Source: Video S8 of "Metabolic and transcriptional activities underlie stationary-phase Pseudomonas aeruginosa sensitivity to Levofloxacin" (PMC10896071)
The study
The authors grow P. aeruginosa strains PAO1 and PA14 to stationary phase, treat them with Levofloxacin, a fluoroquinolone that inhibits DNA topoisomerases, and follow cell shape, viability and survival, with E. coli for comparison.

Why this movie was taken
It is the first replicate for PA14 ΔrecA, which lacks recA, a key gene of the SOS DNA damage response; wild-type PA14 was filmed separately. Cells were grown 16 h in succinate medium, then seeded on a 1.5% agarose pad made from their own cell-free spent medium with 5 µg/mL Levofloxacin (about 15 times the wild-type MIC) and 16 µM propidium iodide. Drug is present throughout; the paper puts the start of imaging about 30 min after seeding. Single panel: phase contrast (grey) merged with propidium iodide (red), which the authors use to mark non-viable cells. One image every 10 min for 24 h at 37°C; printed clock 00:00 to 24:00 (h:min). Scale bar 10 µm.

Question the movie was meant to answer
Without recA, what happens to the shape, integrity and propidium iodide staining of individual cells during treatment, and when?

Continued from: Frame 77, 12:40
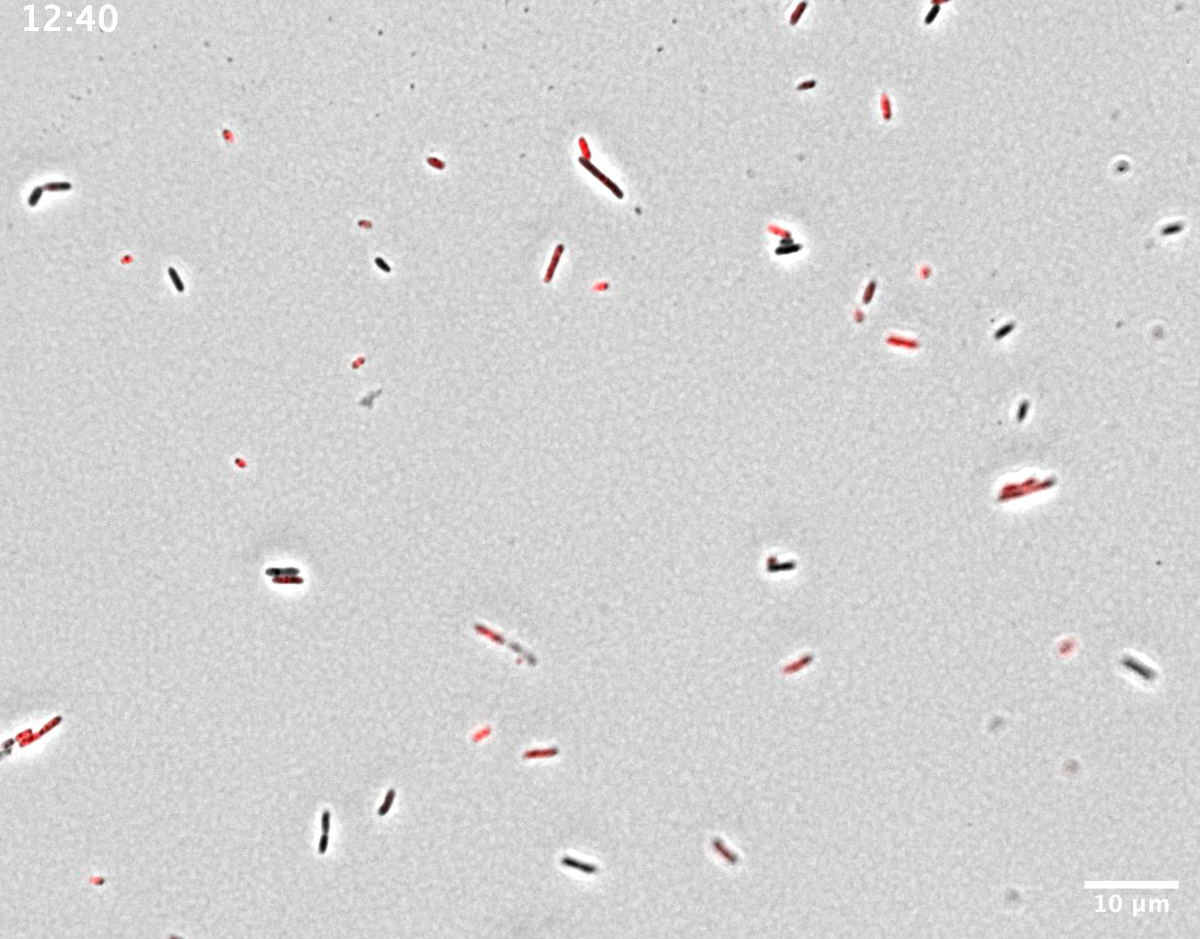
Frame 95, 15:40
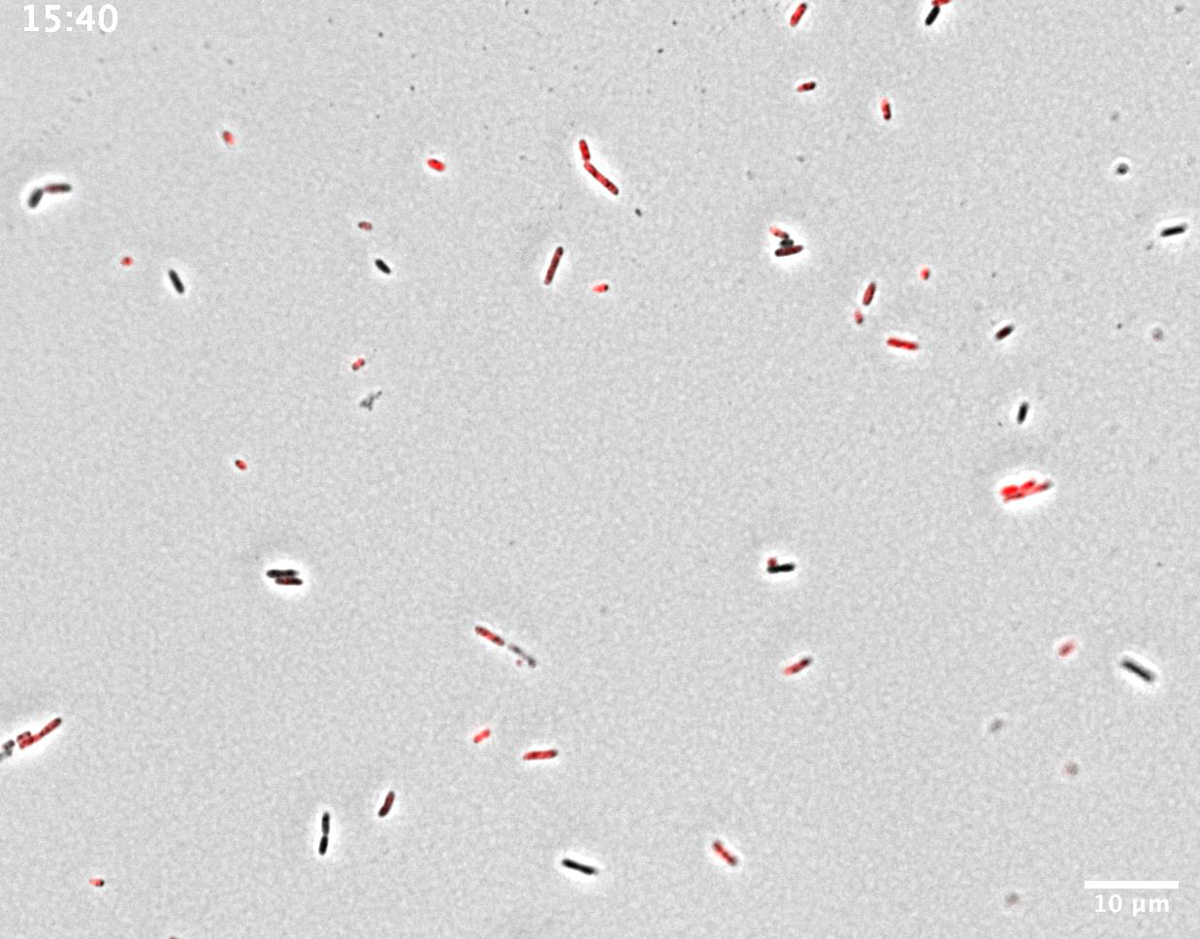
The longest ΔrecA grower is now fully permeable and seems to have lost turgor. Its propidium iodide signal strengthens until about 14:10 and is patchy already by about 13:10, with dark gaps clearest from 14:40. The rod holds about 5.5 µm until 13:00, then shortens to about 4.8 µm, mostly between 14:20 and 15:20. A wall relaxing as internal pressure falls would explain a shrinking cell that keeps its rod outline and starts to shrink only after the membrane leaks. The patches probably mark condensed or fragmented DNA.

Failure also continues gradually elsewhere. In the three-cell group, the dense lower rod excludes the dye until about 14:00, turns faintly positive by 14:40 and is clearer by 15:40. A short, isolated rod begins to leak from about 14:50. The cluster of touching growers, weakly positive since about 08:10, brightens steadily and levels off around 14:00–15:00, so its barrier deteriorated over hours. Dead cells can also lose dye suddenly: the lower rod of the side-by-side pair drops by over 40% around 13:20–13:40 while others hold.

I see no growth or division. Several dense rods, some short and some grown, remain unstained, including the end-to-end pair. They are either dormant or not yet leaky; dye exclusion cannot show whether they could regrow.

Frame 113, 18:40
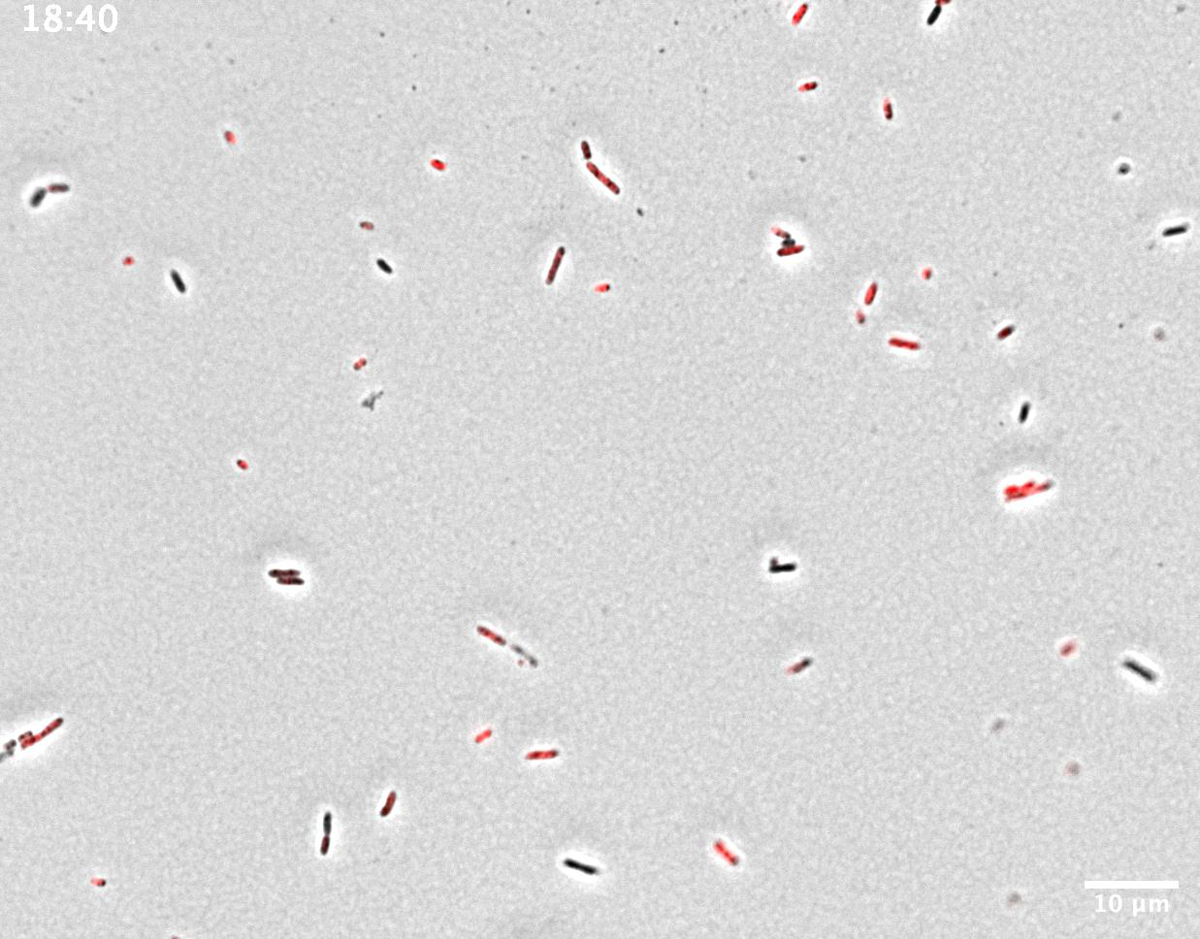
Membrane failure is now reaching ΔrecA cells that had held out, one cell at a time. The short, isolated rod that began to leak around 14:50 stains more clearly by about 17:00. In the end-to-end pair that was still unstained at 15:40, the lower cell turns positive from about 17:30 while the upper remains dark, so even linked cells fail separately. The pale upper rod of the side-by-side pair, granular for some twelve hours, at last gains a faint signal from about 15:40–16:30. None swells or collapses, which fits a slow leak, perhaps from unrepaired breaks plus starvation, rather than lytic bursting.

Some cells that failed earlier lose signal suddenly. One rod drops by over 40% around 15:50 and shortens, a small stained cell touching a dark rod becomes almost unstained around 16:20, and the short partner of the long rod dims around 16:50. Each change takes only 10–20 minutes while other stained cells hold steady, so DNA breakdown or escape is likelier than bleaching or recovery. A late count of stained cells would miss some dead ones.

The long rod stops shrinking noticeably. Several dense rods still exclude the dye, and I see no growth or division.

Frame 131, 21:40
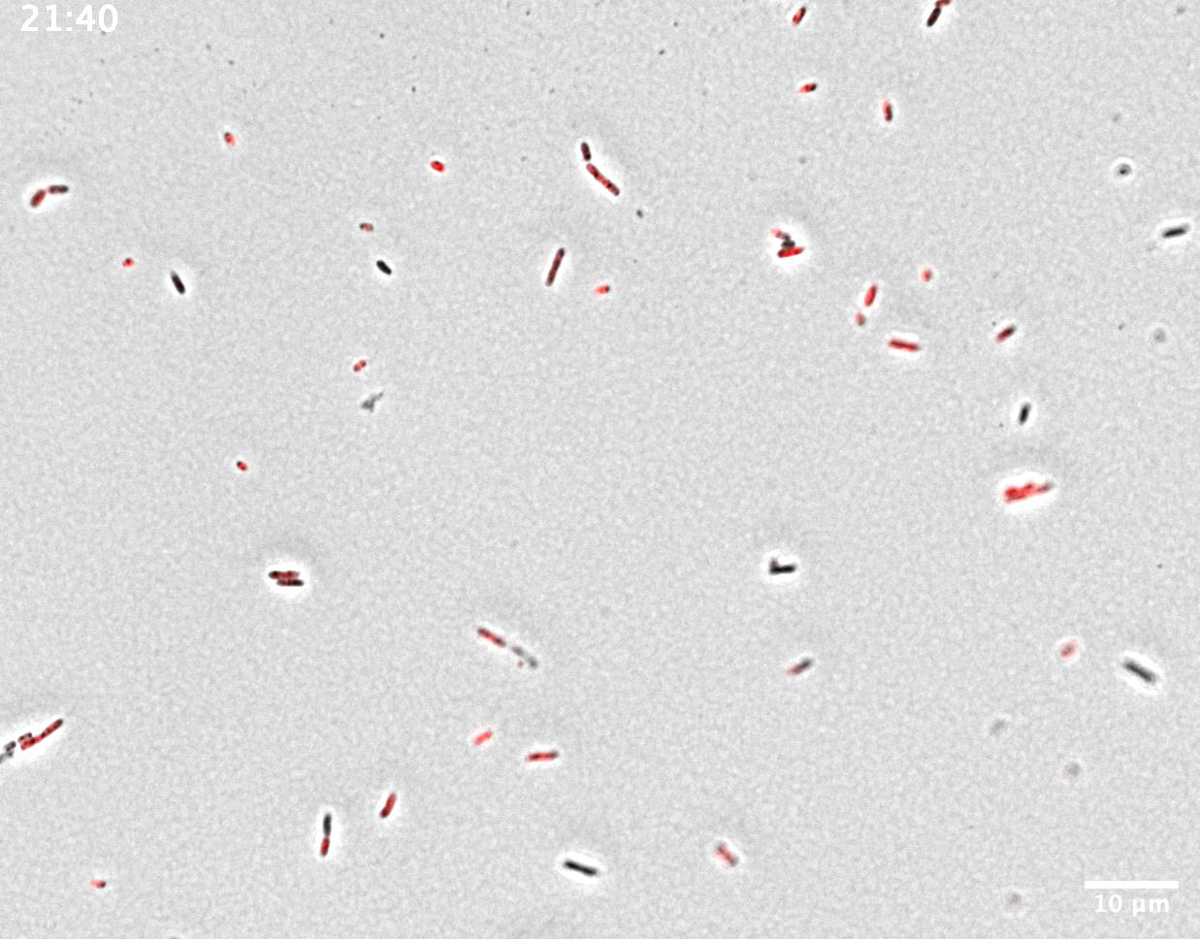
The ΔrecA cells keep losing their membrane barrier one at a time, even after roughly 20 hours in the drug. In the V-shaped pair, the arm that had held out is still dark at 18:40, turns faintly propidium iodide-positive around 19:10–19:40 and is clearly stained by 21:40, more than seven hours after its partner. Relatives can therefore fail at very different times. The lower cell of the end-to-end pair brightens while its partner excludes the dye, suggesting that they no longer share a cytoplasm. The tight side-by-side cluster also stains more strongly, and an isolated rod that had grown early shows a first trace of dye from about 20:30.

Older dead cells are now decaying in sudden steps: one brightly stained rod loses nearly half its signal around 18:40–19:00 and shortens, and another does so around 20:30–20:50. Other stained cells are steady at those times, so breakdown or escape of DNA and contents fits better than bleaching.

I see no growth, division or abrupt lysis. The remaining dense, unstained rods are a minority that are still intact, perhaps dormant, but not proven viable.

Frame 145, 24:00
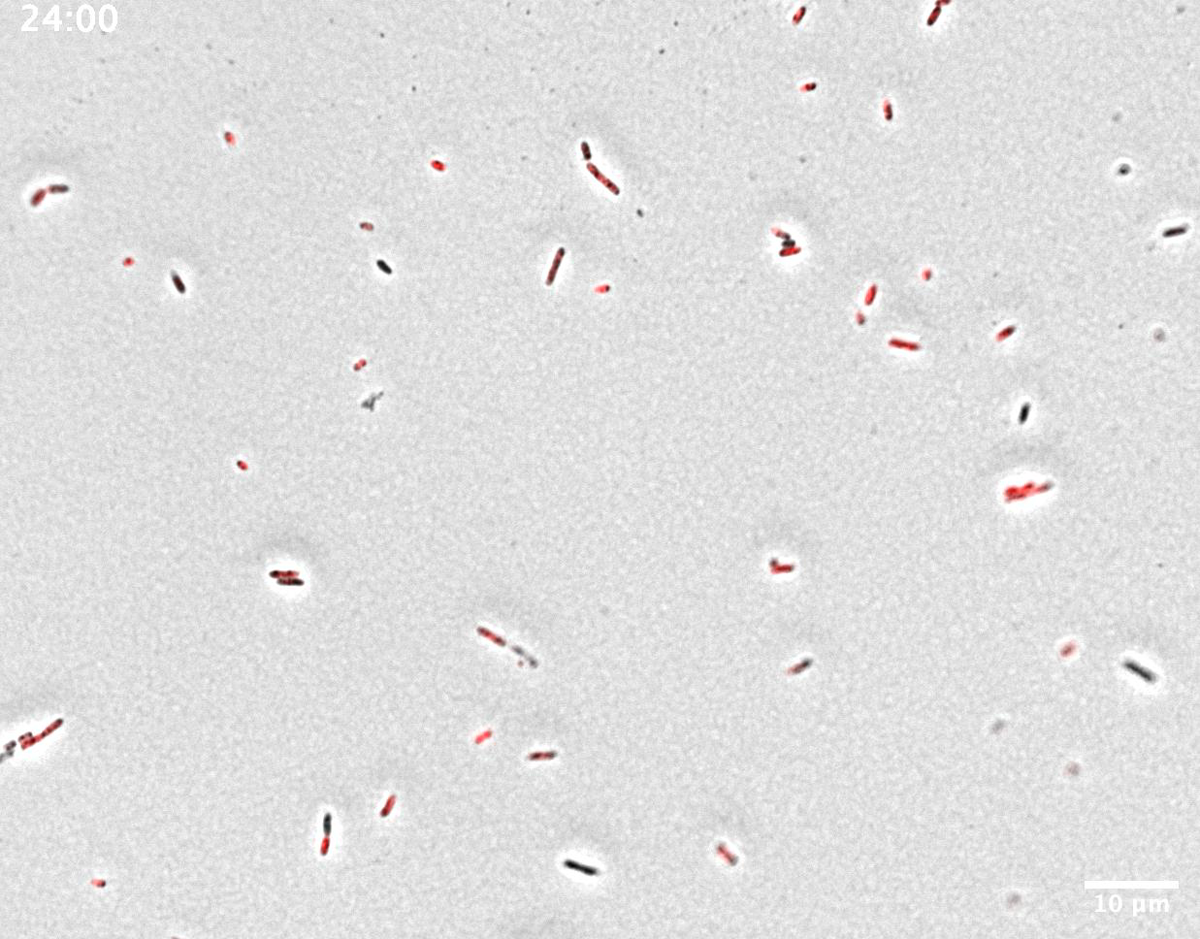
Even at the end of the day-long treatment, the ΔrecA cells are still losing their membrane barrier, and one late failure is abrupt. The dense rod touching a small, long-dead cell still excludes propidium iodide at 22:40, stains strongly along its length at 22:50, peaks around 23:00 and then dims. It keeps its rod outline, so its membrane gave way without lysis; my earlier picture of late failures as only slow leaks was too narrow. A dense rod at the field edge turns positive more gradually, and the isolated rod that showed a trace of dye around 20:30 is a little clearer by 24:00.

Another dead rod loses nearly half its signal around 21:50–22:10 and becomes patchy, probably through DNA breakdown or escape, since other stained cells keep theirs.

About six dense rods, including the upper end-to-end cell, still exclude the dye or nearly so. Nothing grows, divides or filaments. Without RecA, the first failures came among cells that had grown, but across the field the extent of growth does not predict when a cell fails: a rod that hardly grew leaked from 07:40, while others that doubled are still dark. Unrepaired breaks remain a plausible cause of the deaths, though starvation may contribute. Only regrowth without drug could show whether the remaining cells are viable.

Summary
Levofloxacin traps topoisomerases on cut DNA. Without RecA, *P. aeruginosa* should lack recombinational repair, SOS induction and RecA-triggered pyocin release. At 00:00 the cells are compact rods, and about a third already carry propidium iodide, as in the wild-type movie. Most intact cells then elongate despite the drug, about three-quarters of lineages at least one and a half times by 03:00, and some divide, so trapped topoisomerases do not immediately stop envelope growth. Long growers reach about 4–6 µm without forming long filaments. The first clear failures among them come at 05:00–07:00. Two cells collapse, but most become permeable while the wall keeps its rod shape. In the undivided rod of about 6 µm, the cytoplasm first draws back from the poles for two hours. Growth has largely stopped by 12:00. At least seven cells start to leak around 10:10–11:10, and failure then continues cell by cell. The longest rod leaks from 12:40, then shortens, probably through lost turgor. Dead cells later dim, several in sudden steps. About six dense rods still exclude the dye at 24:00. Accumulating unrepaired breaks could explain the delayed deaths, but I see envelopes here, not DNA breaks, and starvation may contribute.

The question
The movie answers the question clearly for visible shape and staining in this field. Without *recA*, most cells elongate modestly or divide, then become propidium iodide-positive from about 05:00 until 24:00, usually keeping their rod outline. Frames 00:00 and 09:00 show growth and early failure; 12:20 and 18:40 show the longest rod intact, then stained and shortened; 24:00 shows the late failures and the few unstained cells. It answers only partly on integrity and cause: dye reports membrane permeability, early staining may precede the drug, and dimming can hide dead cells. In one wild-type PA14 replicate, by contrast, more than ten cells end as pale, collapsed ghosts, which fits RecA-dependent pyocin lysis under fluoroquinolones (PMC4834629); the mutant shows only two clear collapses. More replicates should be counted, and a drug-free control is needed to blame Levofloxacin.

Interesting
1. How much a cell grew does not predict when it failed (no correlation across 21 lineages). The last dye-excluding cells include two that hardly grew, one that doubled to about 4 µm, and the upper end-to-end cell, born of a division. Fairly sure of the growth, unsure about viability. Related work finds that stationary-phase *P. aeruginosa* persisters do not need RecA and mostly avoid breaks (PMC12838390), so survivors here may have little damage. Test: wash out the drug and watch for regrowth.

2. Linked cells can fail together or many hours apart; the V-shaped pair differs by over seven hours. Unequal inheritance of breaks or intact chromosomes could explain this. The timing is clear, the cause speculative. Test: label nucleoids and a break reporter such as Gam-GFP, and follow lineages.

3. Several permeable cells lose 40–60% of their dye within 10–20 minutes, hours after staining, and some shorten at that moment. Other stained cells stay steady, which argues against bleaching as the cause of these steps; slower dimming could still be bleaching. DNA breakdown or escape is my guess. Test: a chromosome label. Endpoint counts could miss these dead cells.

4. The roughly 6 µm rod's cytoplasm shrank from 5.7 to 4.4 µm inside a much less changed outline, then refilled just before dye entered. This suggests loss of water or solutes precedes the membrane leak, but it is clear in only this one rod. Test: a periplasmic marker or an osmolarity change.

